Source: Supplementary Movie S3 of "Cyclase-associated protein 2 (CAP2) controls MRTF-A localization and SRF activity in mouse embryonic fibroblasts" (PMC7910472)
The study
The authors compare immortalized fibroblasts from CAP2 knockout embryos and control littermates, and test what CAP2 does in actin turnover, in the location of the SRF coactivator MRTF-A and in SRF-dependent gene expression.

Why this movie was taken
It is the drug-treated reference for the fluorescence recovery after photobleaching (FRAP) assay of actin turnover. A control (CAP2+/+) fibroblast expresses GFP-actin (green) and was pretreated for 1 h with 200 nM jasplakinolide, a drug that promotes actin polymerization. Single panel, confocal, 63x objective with 6x zoom, 35 °C. The clock printed at top right runs from -10 to 95 s: 5 frames every 2 s before bleaching, then 10 frames every 2 s and 15 every 5 s after it. The methods give a circular bleach region 5 µm in diameter; whether other regions were also bleached is not stated. No scale bar in the frames.

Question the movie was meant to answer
What happens to GFP-actin fluorescence in and around bleached areas over about 95 s in a jasplakinolide-treated control cell?

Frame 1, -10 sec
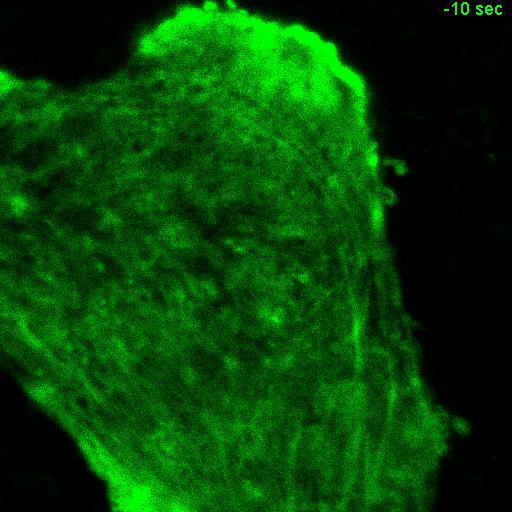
This fibroblast maintains its shape with actin filaments that normally turn over all the time: monomers add mainly at barbed ends, while cofilin-driven severing and disassembly return subunits to the soluble pool. CAP proteins are known to speed disassembly at the pointed ends of cofilin-coated filaments (PMC6876572) and to recharge ADP-actin with ATP (PMC5951797). GFP-actin marks both filaments and free monomers, so brightness reports total actin in the focal plane, not polymer alone.

Before bleaching, the actin is concentrated along the broad, rounded lobe of the cell, in a dense cortical band with a ruffle- or lamellipodium-like look, and at another patch on the opposite margin. Thin stress fibres run along the flanks, and the cell body holds a mottled mesh over a diffuse haze that could be free monomer or filaments too fine to resolve. Small rounded protrusions sit at the edge. The study's untreated control cell shows long parallel stress fibres over a smoother haze, so the mottling could be a drug effect, but one cell of each, focused at different levels, cannot settle that.

Jasplakinolide binds filaments, stabilizes them and favours nucleation, so it should slow subunit release and shrink the monomer pool. Bleaching will test this: unbleached monomer can diffuse in within seconds, but bleached filaments regain signal only by exchanging subunits, growing anew or being carried in. If the drug has locked the network, bleached areas should stay largely dark. A still frame cannot yet show turnover.

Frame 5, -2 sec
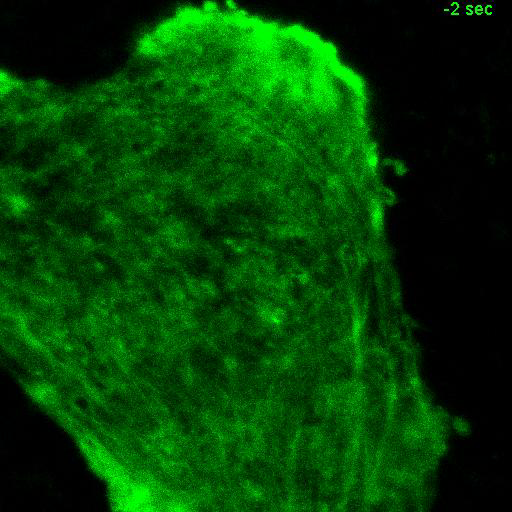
The actin network holds steady over these 8 s. The dense cortical band of the lobe neither advances nor retracts, the flank stress fibres keep their positions, and the same clumps in the cell-body mesh can be recognized throughout. The faint changes in the fine mesh are no larger than the variation between neighbouring frames, and the small protrusions on the flank at most flex slightly.

This stability does not show that jasplakinolide has frozen the filaments. A network that gains and loses subunits at equal rates in place would look just as constant, because labelled subunits replace labelled subunits. It does argue against an active lamellipodium in the lobe: actin in Swiss 3T3 lamellipodia flows inward at about 3 µm per minute (PMC5299216), which would carry texture about 0.4 µm in this time, whereas the texture here moves by less than about 0.05 µm. The interval also provides a usable baseline: imaging costs only about 3% of the GFP-actin signal, and the edge is quiet enough that early changes after bleaching should not be dominated by cell movement.

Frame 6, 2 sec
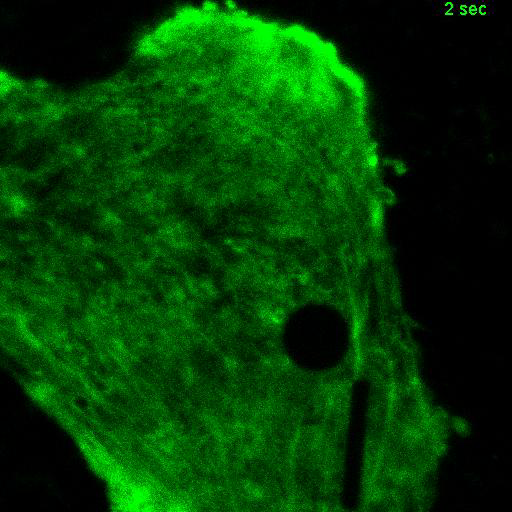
The laser has destroyed GFP fluorescence in two places without visibly disturbing the cell: a disc of the cell-body mesh, and a narrow strip along a flank stress fibre whose upper part stays bright. The actin in both is presumably still there but unlabelled. The spared part of the fibre neither recoils nor shifts, so the fibre was probably not cut.

Both areas are almost as dark as the outside of the cell: the disc keeps under 2% of its signal and the strip about 3%. Their borders are crisp, with only a faint dimming of about 5% within the first micrometre outside. Free monomer diffuses at several µm² per second in other cells, so it should cross a strip about 1.6 µm wide in well under a second (taking the disc as 5 µm). In the study's untreated control cell the bleached areas still have about half their signal in the first frame, and the surroundings are dimmed more, as expected when unbleached and bleached actin mix quickly. The missing refill here suggests that little mobile GFP-actin remains, as expected if jasplakinolide has driven it into filaments, so the haze in the cell body is more likely unresolved filaments than monomer. The laser dose may have differed between the cells, and slower filament exchange remains untested.

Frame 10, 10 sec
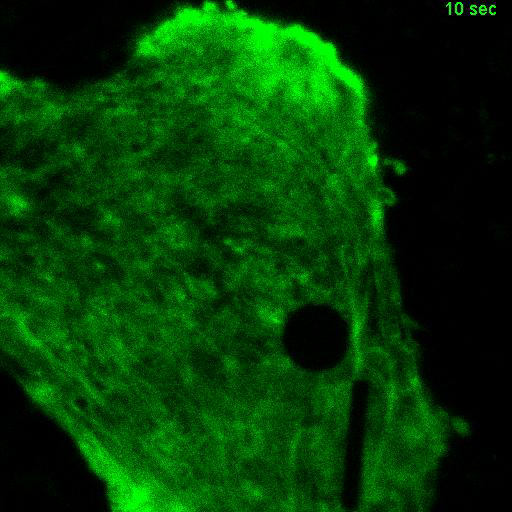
The actin in both bleached areas has exchanged no visible amount of subunits with the rest of the cell. Ten seconds into the clock, the disc and the strip are still nearly black, with no dim rim growing inward and no fibre reappearing along the strip. Diffusing monomer should have filled them by now, so the continued darkness strengthens the case for a very small mobile pool. Filament exchange is only beginning to be tested, because stress fibres in untreated cells often need tens of seconds to minutes to recover.

The borders have stayed sharp and in place. If the disc is 5 µm across, a drift of about half a micrometre should show, so rapid flow of the mesh here is unlikely, though slow flow is not excluded. The cortical band and neighbouring fibres also hold still. Jasplakinolide-stabilized filaments would probably behave this way, but local photodamage could also slow exchange, and only an untreated cell bleached identically would separate the two.

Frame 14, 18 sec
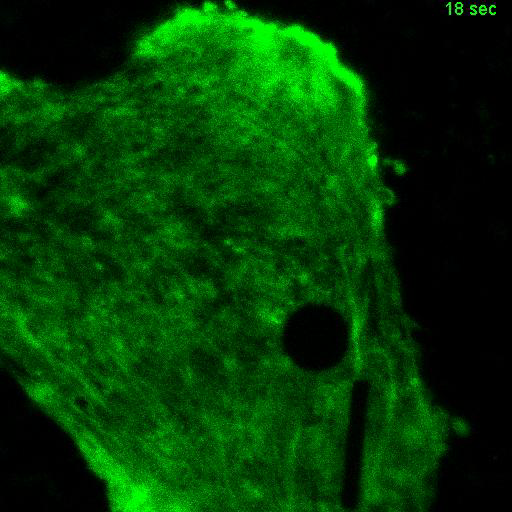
The filaments in the disc and the strip still show almost no subunit exchange. Both remain nearly black and evenly so, with no labelled fibre returning along the strip and no mesh reappearing in the disc. About 16 s after the first bleached frame, exchange with a half-time of around 10 s would have restored more than half of the exchangeable signal, and a half-time near a minute about a sixth. Neither area has regained more than about 1% of its prebleach signal, so even minute-scale turnover is unlikely for most of this actin; a half-time of many minutes remains open.

The bleached borders also act as marks on the mesh. They have stayed sharp and within about 0.03 µm of their first position, so with a 5 µm disc, local flow is probably below about 0.2 µm per minute. The lobe edge holds still too, and texture changes in the mesh beneath it are no larger than frame-to-frame variation. This fits jasplakinolide-stabilized filaments, without proving the drug is the cause.

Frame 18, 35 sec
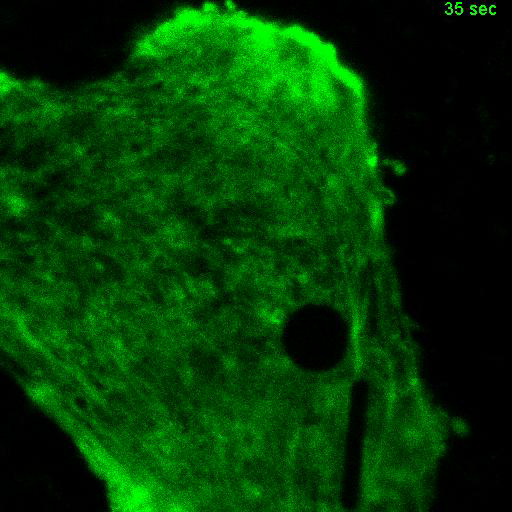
The bleached filaments still hold on to their dark subunits: about 33 s after the first bleached frame, no mesh has returned in the disc and no labelled fibre along the strip. Exchange with a half-time near 30 s would by now have restored about half of the exchangeable signal, and even a one-minute half-time nearly a third. The disc and strip have regained only about 1% of their prebleach signal, so most of this actin probably turns over with a half-time above ten minutes, if at all.

The borders remain sharp and have moved no more than about 0.05 µm, much as the rest of the cell has, which puts local mesh flow below roughly 0.1 µm per minute if the disc is 5 µm. This cell has CAP2, so the disassembly machinery is presumably present but finds few filaments it can take apart; in other cells jasplakinolide blocks the binding of cofilin to filaments (PMC2654150). The lobe's cortical band was not bleached, but its texture is also steady, with none of the inward flow expected of a treadmilling lamellipodium. Exchange in place there remains untested.

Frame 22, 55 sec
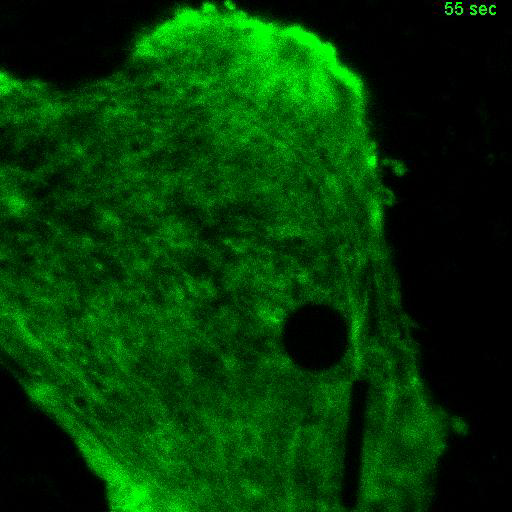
The filaments in the two bleached areas stay locked: about 53 s after the first bleached frame, the disc and the stress-fibre strip have regained only about 1 to 1.5% of their GFP-actin signal. Even exchange with a one-minute half-time would by now have restored nearly half of the exchangeable signal, so for most of this actin, turnover probably takes tens of minutes or more, or has stopped.

The bleached borders are still crisp, so short labelled filaments or oligomers are not visibly spreading in from the sides either. Two effects of jasplakinolide could act together here: filaments that hardly release subunits, and too little free monomer to build new labelled ones. The darkness cannot separate them. Elsewhere, the lobe's cortical band, the coarse clumps and the small flank protrusions keep their form, with only frame-level variation in the fine mesh. The network is not perfectly still, though: the lobe and the cell end that holds the strip have crept about 0.1 µm toward each other. That slow shortening probably reflects residual contraction, but nothing here reports myosin.

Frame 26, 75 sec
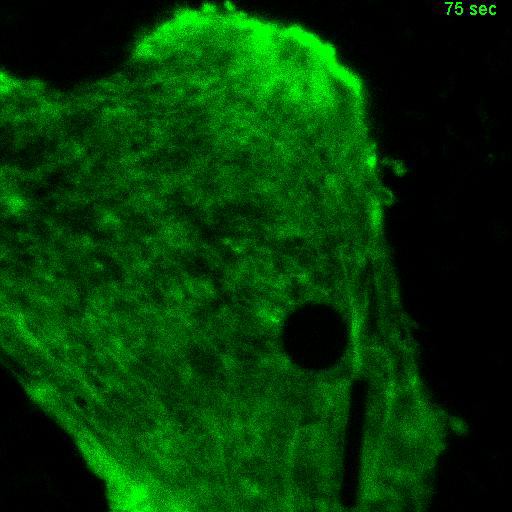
The filaments in both bleached areas still hold their dark subunits about 73 s after the first bleached frame, with no mesh returning in the disc and no labelled fibre in the strip. Even exchange with a two-minute half-time would by now have restored about a third of the exchangeable signal. The regained signal is still only about 1 to 1.5%, so this strengthens the case for turnover over tens of minutes or longer.

Labelled filaments do not slide along the stress fibre into the gap: its bright, spared part still fades out just short of the strip, as it did before, and the strip's end stays sharp. The whole neighbourhood is moving slightly instead. The disc, the strip and the mesh around them have shifted together by about 0.1 µm or a little more toward the cell interior, while the lobe at the opposite end moves the other way along the cell's long axis. A stabilized network can still be pulled: in neuronal growth cones given jasplakinolide, myosin II keeps contracting the network as assembly falls (PMC3281045), and the same may happen here. The lobe's band and coarse clumps keep their form, and the fine mesh beneath it keeps its pattern apart from noise between frames.

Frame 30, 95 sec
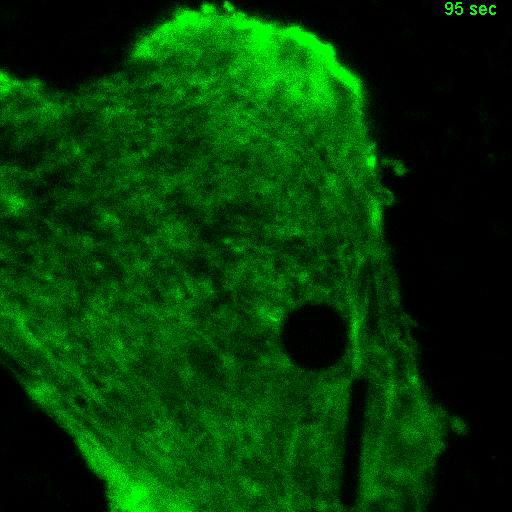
The actin in the disc and the strip ends the recording almost as it began after bleaching: about 93 s after the first bleached frame, the disc has regained about 1% of its prebleach signal and the strip about 1.5%. Even a two-minute half-time would by now have restored about 40% of the exchangeable signal, so most of these filaments probably turn over with a half-time near an hour or longer, or hardly at all. The borders have stayed sharp, so flow has not carried labelled actin into the dark areas. The marks have moved with the network instead: the lobe and the strip end of the cell have come about 0.2 µm closer, a shortening of under 1% that probably reflects slow contraction of a stabilized network, on top of a small common shift that could be drift.

The lobe's cortical band and the coarse clumps keep their form, and the fine mesh beneath the lobe also keeps its pattern from just after bleaching to the end. In the study's untreated control cell, fibre patterns change clearly over the same time and the bleached areas rise from about half to about 85% of their prebleach signal. For the assay, this cell therefore probably marks the no-turnover limit: having CAP2 is not enough to restore exchange when jasplakinolide stabilizes filaments and, probably, depletes monomer. One cell of each, with an unknown match in bleach dose, makes that attribution likely rather than certain, and the movie cannot show what CAP2 itself contributes.

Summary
Fibroblast actin normally cycles: filaments gain monomers, age, and return subunits through severing and depolymerization, helped by cofilin and CAP proteins. Jasplakinolide stabilizes filaments and promotes nucleation, so it should slow release and deplete monomer.

From -10 to -2 s, GFP-actin held a steady pattern: a dense cortical lobe without lamellipodial flow, flank stress fibres and a mottled mesh. This alone could not separate locked filaments from balanced turnover in place. By 2 s, bleaching had darkened a disc of mesh and a strip along a stress fibre to under 2% and about 3% of their signal, without the rapid refill expected from abundant diffusing monomer.

By 95 s the disc had regained only about 1% and the strip about 1.5%, and their borders stayed sharp. The network moved only slightly: from about 55 s the lobe and the strip end of the cell crept together, by about 0.2 µm (under 1% of the distance) at 95 s. Because the two ends moved in opposite directions along the cell's length, this is not just stage drift; it is probably slow contraction. Most sampled filaments therefore exchanged little actin, probably because filaments were stabilized and monomer was scarce.

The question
GFP-actin fluorescence recovers by only about 1 to 1.5% of its prebleach level in the bleached disc and strip during about 93 s after the first bleached frame. The 2, 18, 55 and 95 s frames show this, with the -10 s frame showing the labelled actin beforehand. Around the areas, GFP-actin remains bright up to crisp borders, with only a faint rim of about 5% dimming that neither spreads nor refills, and no labelled actin moving inward.

The movie answers the descriptive question clearly. In the study's untreated control cell, the bleached areas hold about half their signal in the first frame and reach about 85% by 95 s, which makes jasplakinolide the likely cause of the block. One cell of each, with an unknown match in bleach dose, leaves this short of proof, and the movie cannot show CAP2's contribution.

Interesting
1. Stress-fibre actin and cell-body mesh both stay dark, though such networks often turn over at different rates. Jasplakinolide and monomer depletion may override architecture, but stress-fibre actin recovered only weakly even without the drug in other mouse fibroblasts (PMC5158027). The shared lack of recovery is clear; the cause is moderately likely. Paired disc and strip bleaching across a dose series, with measured G-actin, could test it.

2. The network shortens slightly while exchanging almost no subunits, and the spared stress fibre neither recoils nor slides into the strip. Myosin may keep pulling on filaments that no longer turn over, as it does in growth cones given jasplakinolide (PMC3281045). The convergence is small but measurable; myosin's part is a guess. Adding a myosin inhibitor to drug-treated cells would test it.

3. Small flank protrusions, one ring-like with an actin-rich rim, persist from -10 to 95 s. They could be stalled blebs, since blebs in other cells retract within a minute or two (PMC4632591), or adherent membrane remnants. Persistence is fairly certain, identity is not. Membrane and myosin labels in z-stacks, before and after drug, would distinguish them.

